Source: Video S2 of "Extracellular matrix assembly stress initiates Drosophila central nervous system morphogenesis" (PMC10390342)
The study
The authors film the embryonic ventral nerve cord (VNC) from stage 15, when it normally shortens ("condensation"), and ask what part cells and the surrounding basement membrane play. Hemocytes (macrophages) are major producers of collagen IV (Col4).

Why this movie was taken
To compare perturbed embryos with controls. It has three parts. Part 1: laminin, perlecan and col4 mutants, glia labelled for actin (left), with PIV maps (right; colour = speed, arrows = direction). Part 2: hemocytes (magenta) and VNC (green) in control embryos, embryos lacking hemocytes, and embryos whose hemocytes express dominant negative Rac (Rac DN) to block migration from the head; PIV on the right. Part 3: inverted grey, three rows: control, hemocytes>RacDN, hemocytes>RacDN plus dominant negative Col4 (G552D). Blue and green arrows mark the VNC tail at the start and end of imaging. The clock reads 276 min in the last frame. Part 3's marker and microscope, and any scale bar, are not stated.

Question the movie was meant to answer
How does the VNC move and change shape in each genotype compared with control?

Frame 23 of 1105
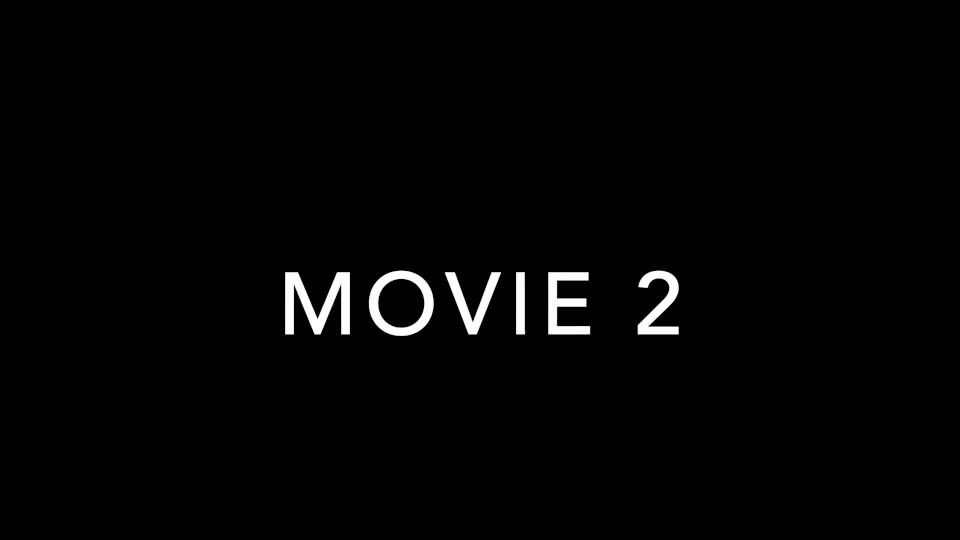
The embryonic ventral nerve cord is the fly's equivalent of a spinal cord: segmentally repeated neurons and their axon tracts, supported and wrapped by glia and enclosed in a basement membrane of laminin, collagen IV, perlecan and nidogen. After germband retraction it still runs most of the embryo's length; from stage 15 it shortens along the head-tail axis, so its tail end moves toward the head. Earlier work implicates contractility in glia and neurons (PMC9905486), and also the matrix, since loss of collagen IV or of hemocyte migration impairs condensation. Hemocytes are born in the head mesoderm and spread along the cord by Rac-dependent migration, secreting much of the collagen IV as they go.

The experiment separates these contributions by removing matrix components, removing the hemocytes, holding them near the head, or making them express a dominant negative collagen IV. If cells supply the force, the matrix might still be needed to transmit it, resist it or give it direction. Earlier work found that misdirected hemocytes leave dense matrix around the head and sparse matrix around the tail (PMC5714436). That such unevenness could bias where the cord moves is a guess to test.

This frame is only the title card, so no embryo is visible and the cord's starting state cannot yet be judged.

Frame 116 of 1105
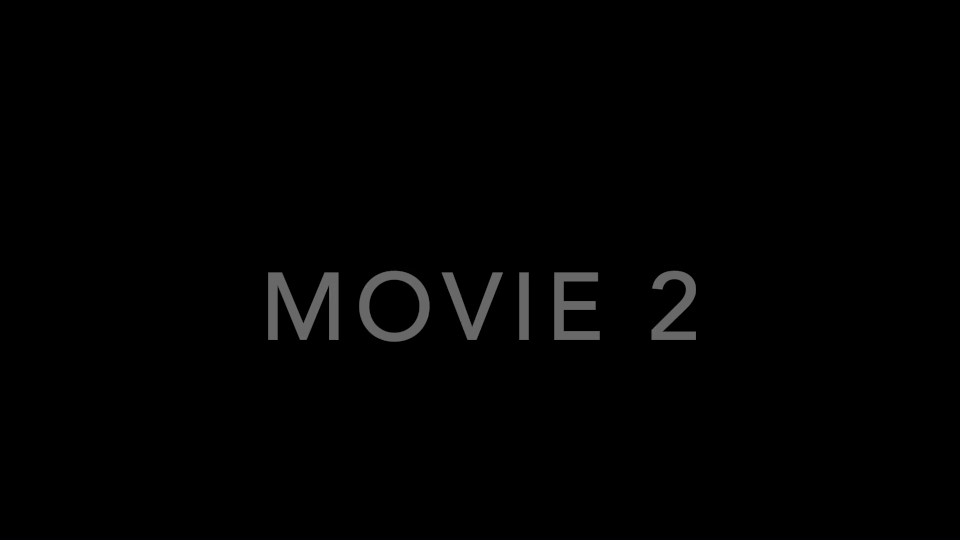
No embryo has appeared yet: the title card is only fading out, so this interval says nothing about the nerve cord, and no developmental time should be counted from it.

The first comparison will be among laminin, perlecan and collagen IV mutants, and these proteins do different jobs. From work on other basement membranes, laminin binds cell receptors such as integrins and starts matrix assembly, collagen IV forms the covalently crosslinked network that bears tension, and perlecan tends to soften or counter that network. If the matrix only passes on glial and neuronal contraction, losing laminin or collagen IV should slow or disorganise the tail's movement toward the head, while losing perlecan could have a different effect. The actin label in glia should show whether the cord's cells still deform when the matrix fails, which would separate a loss of force from a loss of its transmission. These are predictions, not observations.

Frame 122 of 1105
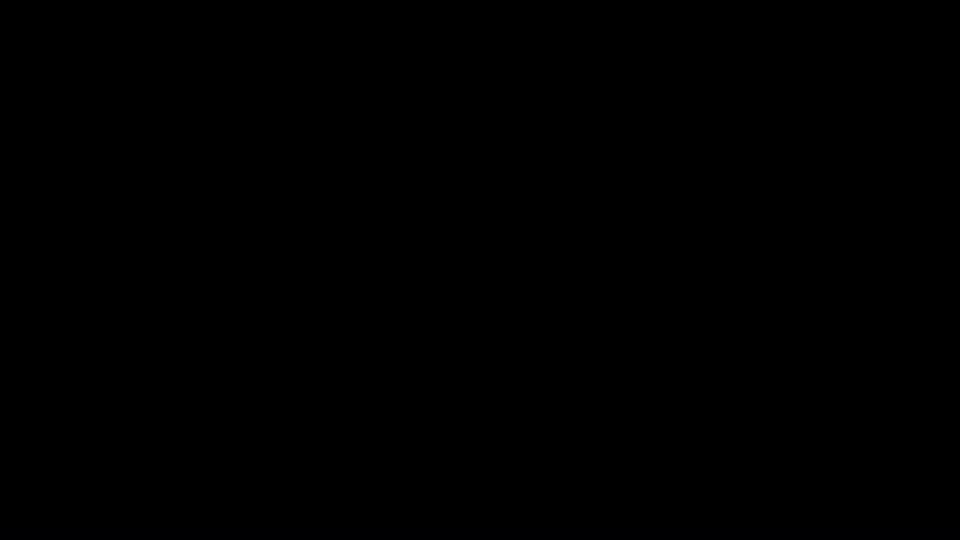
The nerve cord is still not in view: the title has gone and the frame is blank even when brightened, so the darkness is an edit between title and data rather than an embryo lacking glial signal. Nothing can be said yet about condensation in any genotype, and no developmental time has passed.

One point is worth settling before the mutants appear. Apart from any maternally supplied product, each may be missing its matrix component from well before condensation, so a cord that fails to shorten could reflect an earlier defect, for example in germband retraction, hemocyte spreading or glial wrapping, rather than a need for that protein during condensation itself. The cord's shape and length when each recording starts will therefore matter as much as how its tail moves afterwards.

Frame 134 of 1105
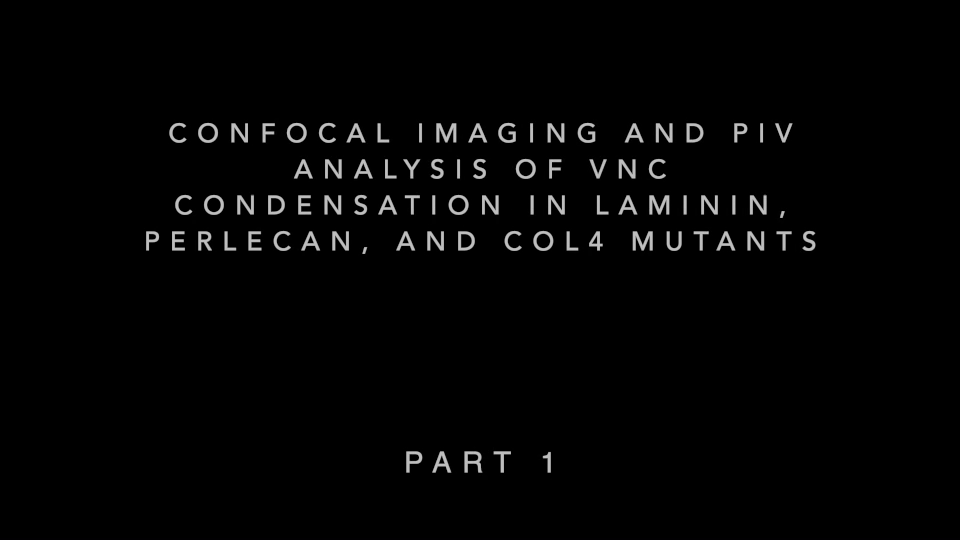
The nerve cord is still out of view: this interval only brings up the card for Part 1, confirming that the laminin, perlecan and collagen IV mutants come first, so nothing has yet been shown about condensation in any of them.

The card pairs confocal imaging with PIV, which matters for how the coming motion can be read. PIV tracks how the labelled glial actin pattern shifts between time points, so it reports tissue velocity, not force. A cord whose glia pull normally but whose matrix fails to pass on the load, and a cord whose glia pull weakly, could both give slow maps. The spatial pattern should be more telling: true shortening requires a velocity gradient along the cord, either a tail that moves headward faster than the segments ahead of it or two ends that converge. In other work condensation is bidirectional and oscillatory (PMC9905486). Uniform velocity would instead mean the whole cord is sliding or the embryo is shifting or twitching.

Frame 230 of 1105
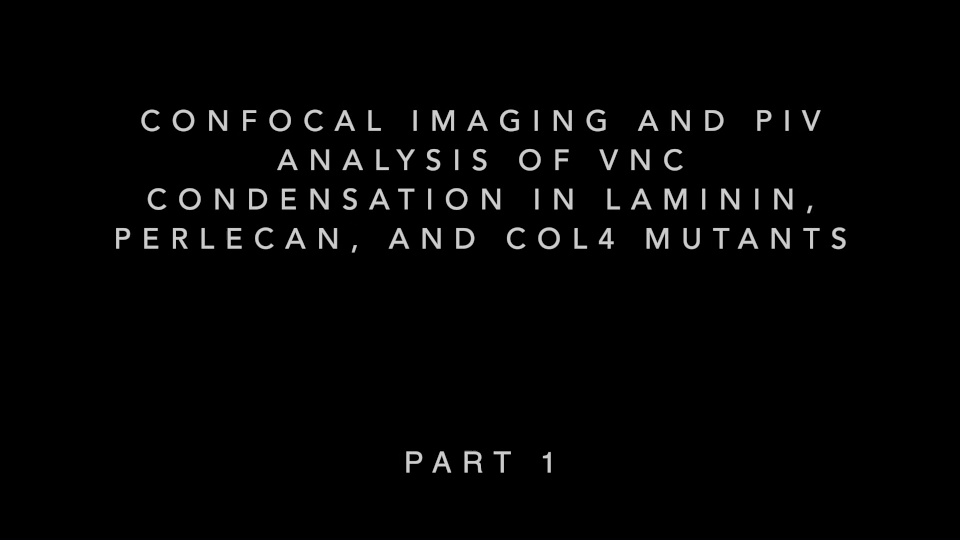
The nerve cord is still not shown: the Part 1 card stays up throughout and is only starting to fade, so no condensation has been seen and no developmental time can be counted.

The three mutants are not clean single-component removals. In fly embryos basement membrane is built in order: perlecan needs laminin and collagen IV to be incorporated, and without laminin collagen IV forms disorganised deposits (PMC5714436). A collagen IV mutant probably loses perlecan as well. Hemocytes also fail to migrate properly along the nerve cord in laminin mutants (PMC5695906), which could reduce or misplace collagen delivery. If laminin and collagen IV mutants look alike, they may share a missing or disordered collagen network; a milder perlecan phenotype would point to collagen rather than perlecan as the critical part.

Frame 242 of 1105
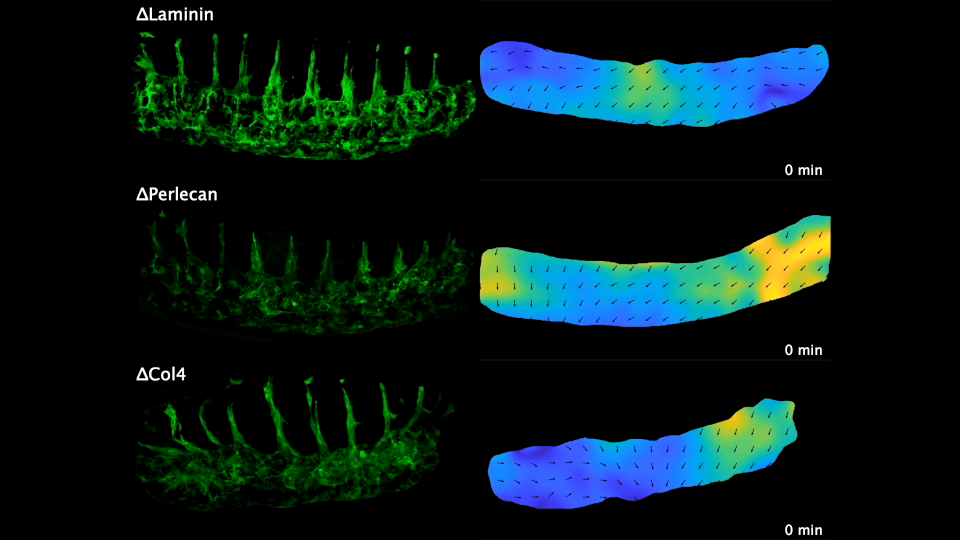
All three mutants begin with a segmented nerve cord and a glial network, so losing these matrix proteins has not stopped glia from populating the cord. Regularly spaced actin-rich processes rise from it, probably glia following segmental nerves. The col4 cord already looks less orderly, with a bumpy outline and several bent processes, which suggests earlier disruption, although there is no control in this comparison.

Taking the faster perlecan end as the tail, its tissue moves headward and ventrally, slowing toward mid-cord as expected for shortening, but its front end also moves ventrally. In the laminin mutant the tail is slow and the quickest patch is mid-cord, so tissue there is not being compressed from behind. In the col4 mutant the rear moves mainly ventrally, while arrows near the front point tailward, so its ends weakly converge.

This is a single 0 min map, so twitching or drift could contribute.

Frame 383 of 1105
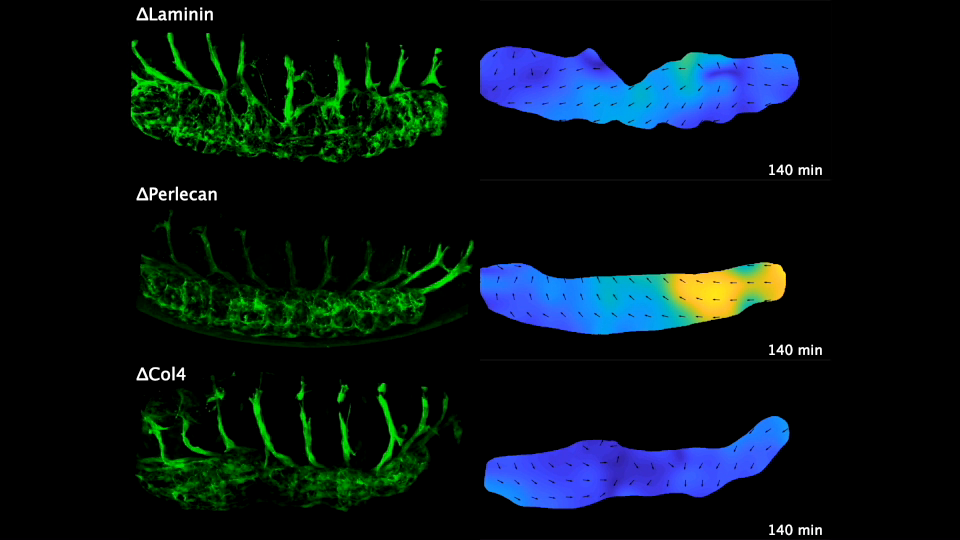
Without perlecan the nerve cord still condenses: its tail travels headward, fastest from about 40 to 110 min and slower by 140 min, while the front stays slow. That gradient compresses the cord by at least an eighth, a minimum because the tail starts outside the field, and the rearmost glial processes become long and oblique, probably dragged at their bases while their outer ends stay anchored.

The laminin cord shortens less than its retreating tail suggests. The tail moves headward by about a tenth of the visible length, but the front and middle drift headward too, so much of this is the cord sliding rather than compressing. A deep dorsal notch grows mid-cord as nearby processes tilt, suggesting uneven, buckling deformation. The col4 cord hardly shortens: early rear motion fades by about 70 min, and slow tailward flow in front meets ventral flow behind at a nearly still, lumpy middle. Its rear sinks ventrally and its outline there thins, so the tissue deforms without the ends drawing together.

Glia remain actin-rich in all three, so lost actin is an unlikely cause. Probably laminin and collagen IV help cells turn their contraction into coherent axial movement, with perlecan less critical, though earlier defects could contribute and no control is shown.

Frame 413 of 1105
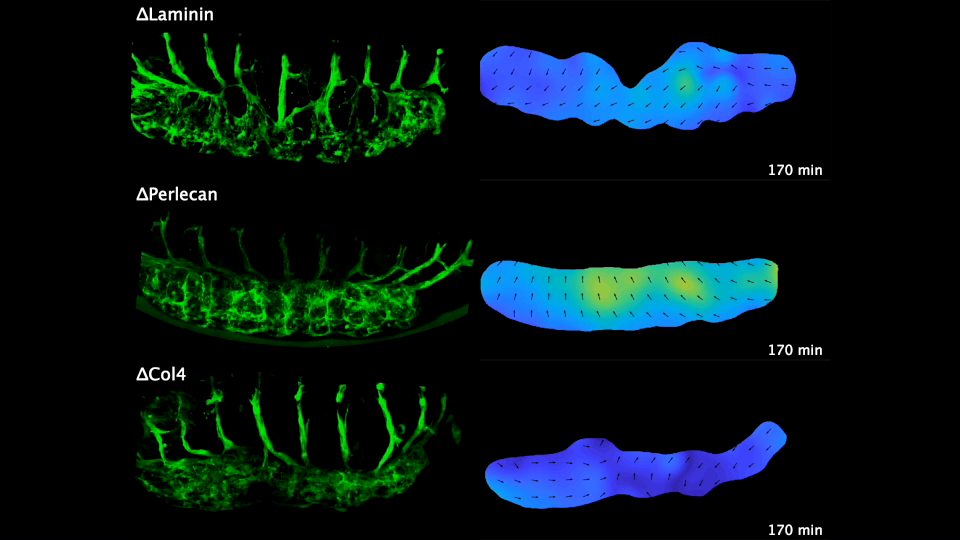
Without perlecan, the nerve cord is leaving its fast shortening phase. Tail speed falls steadily from 140 to 170 min, and the tail advances headward only a little more. The fastest tissue is now at mid-cord, where arrows point increasingly dorsally, so the gradient that compressed the cord is flattening. Tension along a ventrally bowed cord could lift its middle this way, but the front rises too, so a slow roll or shift of the embryo is at least as likely. Its glial actin network meanwhile brightens into clear segmental repeats, probably as packed segments and maturing glia concentrate the label.

The laminin cord keeps deforming locally instead of shortening: its dorsal notch persists between increasingly raised shoulders, and rounded gaps in the glial network near the process bases become clearer. Probably the glia still pull, but against poorly anchored tissue that opens up rather than moving as one.

The col4 cord barely moves. Its mid-cord glial signal drops at about 150 min, leaving a faint neck between the front and rear masses, but largely returns by 170 min. This is more likely a brief shift out of the imaged plane than a break, and overall length and lumpy shape hardly change.

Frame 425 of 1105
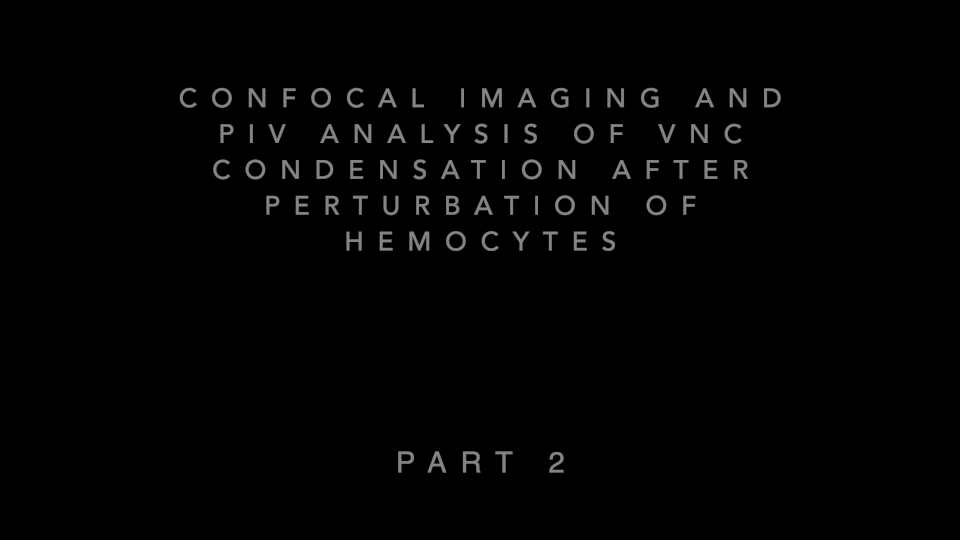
The nerve cords of the three matrix mutants show no further change: their recordings end at 170 min, and the Part 2 card comes up before any new embryo appears.

The next test leaves the matrix genes intact and instead alters the cells that deliver much of the collagen IV. Embryos without hemocytes lose that supply everywhere, whereas Rac DN hemocytes should still secrete it, but mostly near the head. If only the total amount matters, the Rac DN cord might do better than the hemocyte-free one. If placement matters, it could do as badly, or move in an abnormal direction set by the uneven supply.

Collagen is not the only possible link. Hemocytes also make laminin and clear dying cells from the embryonic cord, so a defect in either genotype would not by itself implicate collagen IV. Part 2 also brings the first control, needed to judge how normal the perlecan mutant's shortening really was.

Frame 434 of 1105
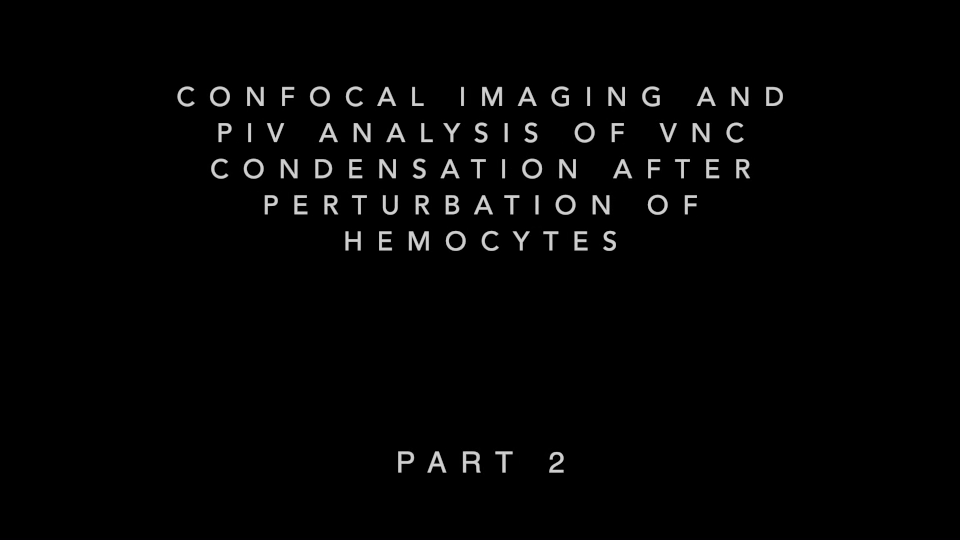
No nerve cord or hemocyte is visible yet: only the Part 2 card is brightening, so nothing can be added about condensation and no developmental time has passed.

Because Part 2 labels hemocytes as well as the cord, it can show whether each manipulation worked: whether hemocytes are absent in one genotype and held near the head in the Rac DN one. It does not label collagen IV, so any uneven supply will have to be inferred from where the cells sit. That inference has some support: when hemocyte migration was disrupted by another route, dense matrix formed in the head and sparse matrix around the tail of the cord (PMC5714436). Whether Rac DN hemocytes secrete as well is an assumption. Rac also supports engulfment of dying cells in fly hemocytes, so Rac DN may impair clearance too. The most informative result would be a cord that moves differently when hemocytes are stranded than when they are missing, since simple loss of supply along the cord would not readily explain that.

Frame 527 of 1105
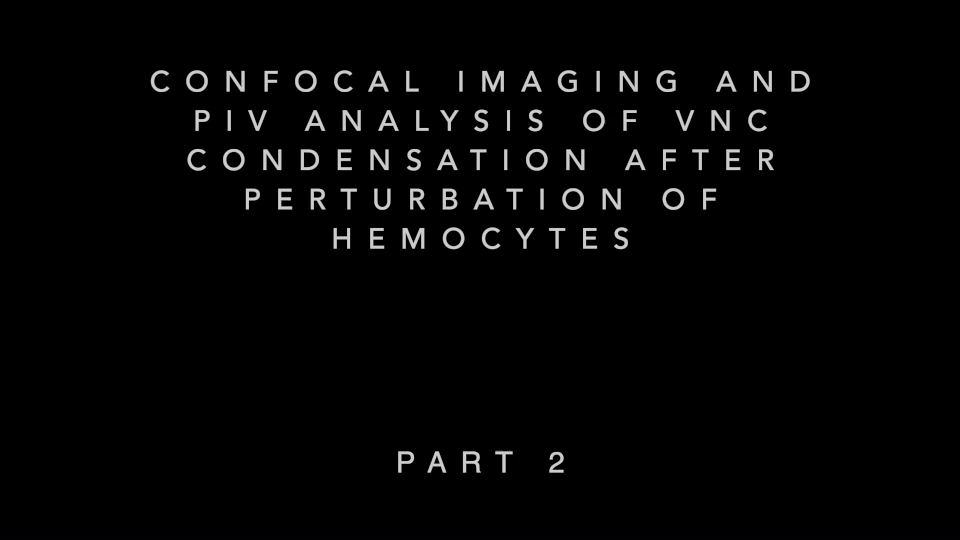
The nerve cord and hemocytes are still out of view: the Part 2 card stays up throughout and is only starting to fade, so no condensation has been seen and no developmental time can be counted.

From other work, hemocytes mostly finish spreading along the cord before or around the time it starts to shorten. Control hemocytes should therefore already line the cord when imaging begins, and the perturbed embryos would enter condensation with an altered matrix rather than losing it midway.

Hemocytes on the ventral side move through a narrow space between cord and epidermis, and earlier studies link their passage to the separation of these two tissues. A cord without them might stay attached to the epidermis and be held back by that tether, a mechanical alternative to missing collagen IV. A cord that stays close to the ventral epidermis would hint at this; one that lifts away but still fails to shorten would argue against it.

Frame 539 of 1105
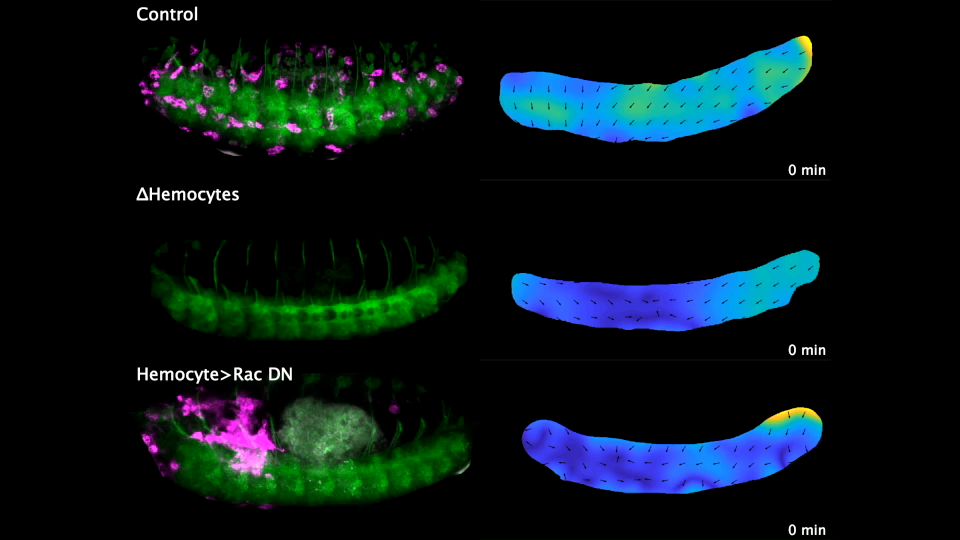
Both hemocyte manipulations have worked by the time imaging starts. Control hemocytes are already scattered from head to tail along the cord, as expected if dispersal is largely over before shortening. None are visible in the ΔHemocyte embryo, and Rac DN hemocytes form a dense mass around the front of the cord with few farther back. Collagen supply should therefore be distributed, missing or concentrated near the head, though collagen itself is not labelled. The large rounded body above the Rac DN cord is probably yolk-filled gut autofluorescence. All three cords are long and segmented, so hemocytes are not needed to build them this far.

The control tail moves headward and ventrally, fastest at its tip. Without hemocytes, the rear moves headward more slowly and meets weak tailward flow at a nearly still mid-cord, recalling the col4 mutant's tailward front. The Rac DN tail tip is fast but directed mainly ventrally, while the rest is slow and disordered. One map cannot exclude twitching. The epidermis is not labelled, so tethering remains untested.

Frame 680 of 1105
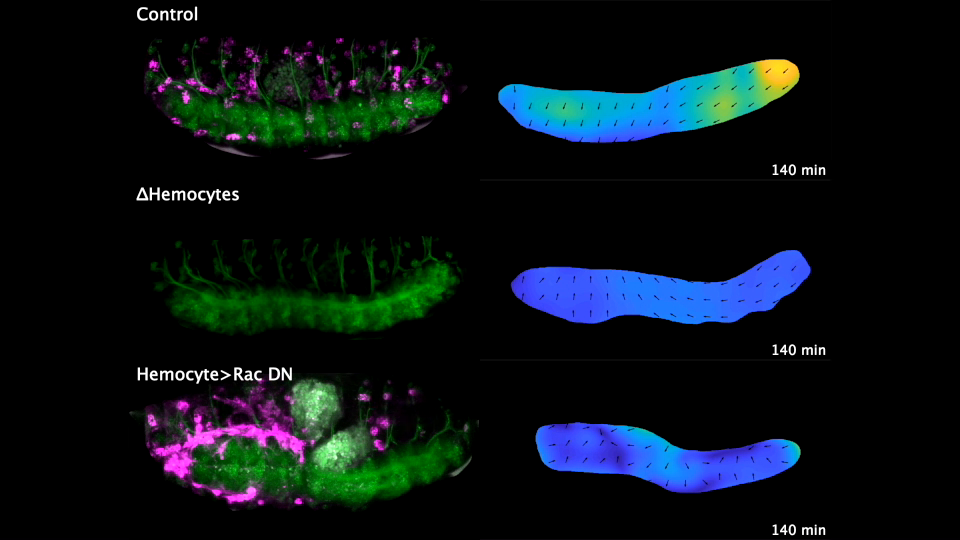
The control cord enters sustained condensation: its tail moves headward fast from about 40 to 140 min while the front is mostly slow, the gradient expected for axial compression. The tail may begin beyond the imaged region, so outline length probably understates shortening. Hemocytes remain dispersed throughout.

Without hemocytes, rear and middle creep headward together with little gradient, while the front turns dorsally and the cord bends gently. Its early tailward flow in front was transient.

Rac DN hemocytes spread over the dorsal and ventral faces of the front cord, nearly encasing it, but few reach the rear. The encased front becomes a sharply bounded lobe, without clear thickening, and moves tailward and dorsally, most clearly at 70–110 min. The rear tissue scarcely moves headward, so the front is pushed or pulled against a nearly fixed rear and an S-shaped bend forms near the hemocyte boundary. This reversal is absent without hemocytes, supporting my guess that uneven matrix biases movement, probably by making the front mechanically different. Collagen is unseen, and the lobed gut, now subdividing as the midgut normally does, could press on the bend.

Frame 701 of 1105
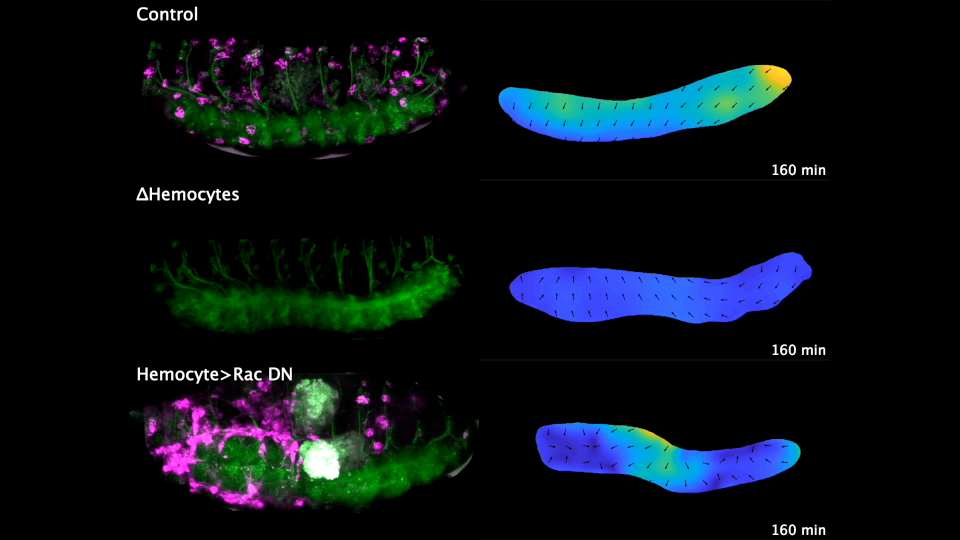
The control cord is still condensing at 160 min: its tail tip remains the fastest tissue and keeps moving headward and ventrally, although the fast zone has shrunk. The middle and front drift mainly ventrally, so axial shortening is increasingly confined to the rear while the cord as a whole bows downward.

Without hemocytes, the cord slows further and its speed becomes nearly uniform. Its outline barely shortens, so the tissue is creeping without effective compression.

In the Rac DN embryo, tailward motion at the hemocyte-encased front has faded into slow, disordered flow. The bend behind it speeds up, its arrows pointing headward and ventrally, just as a gut lobe brightens and sits against it. The lobe may be pushing the cord, or its autofluorescence may be feeding gut motion into the PIV, so this local burst is poor evidence for cord contraction. The earlier front reversal, away from the lobe, is less affected by that concern.

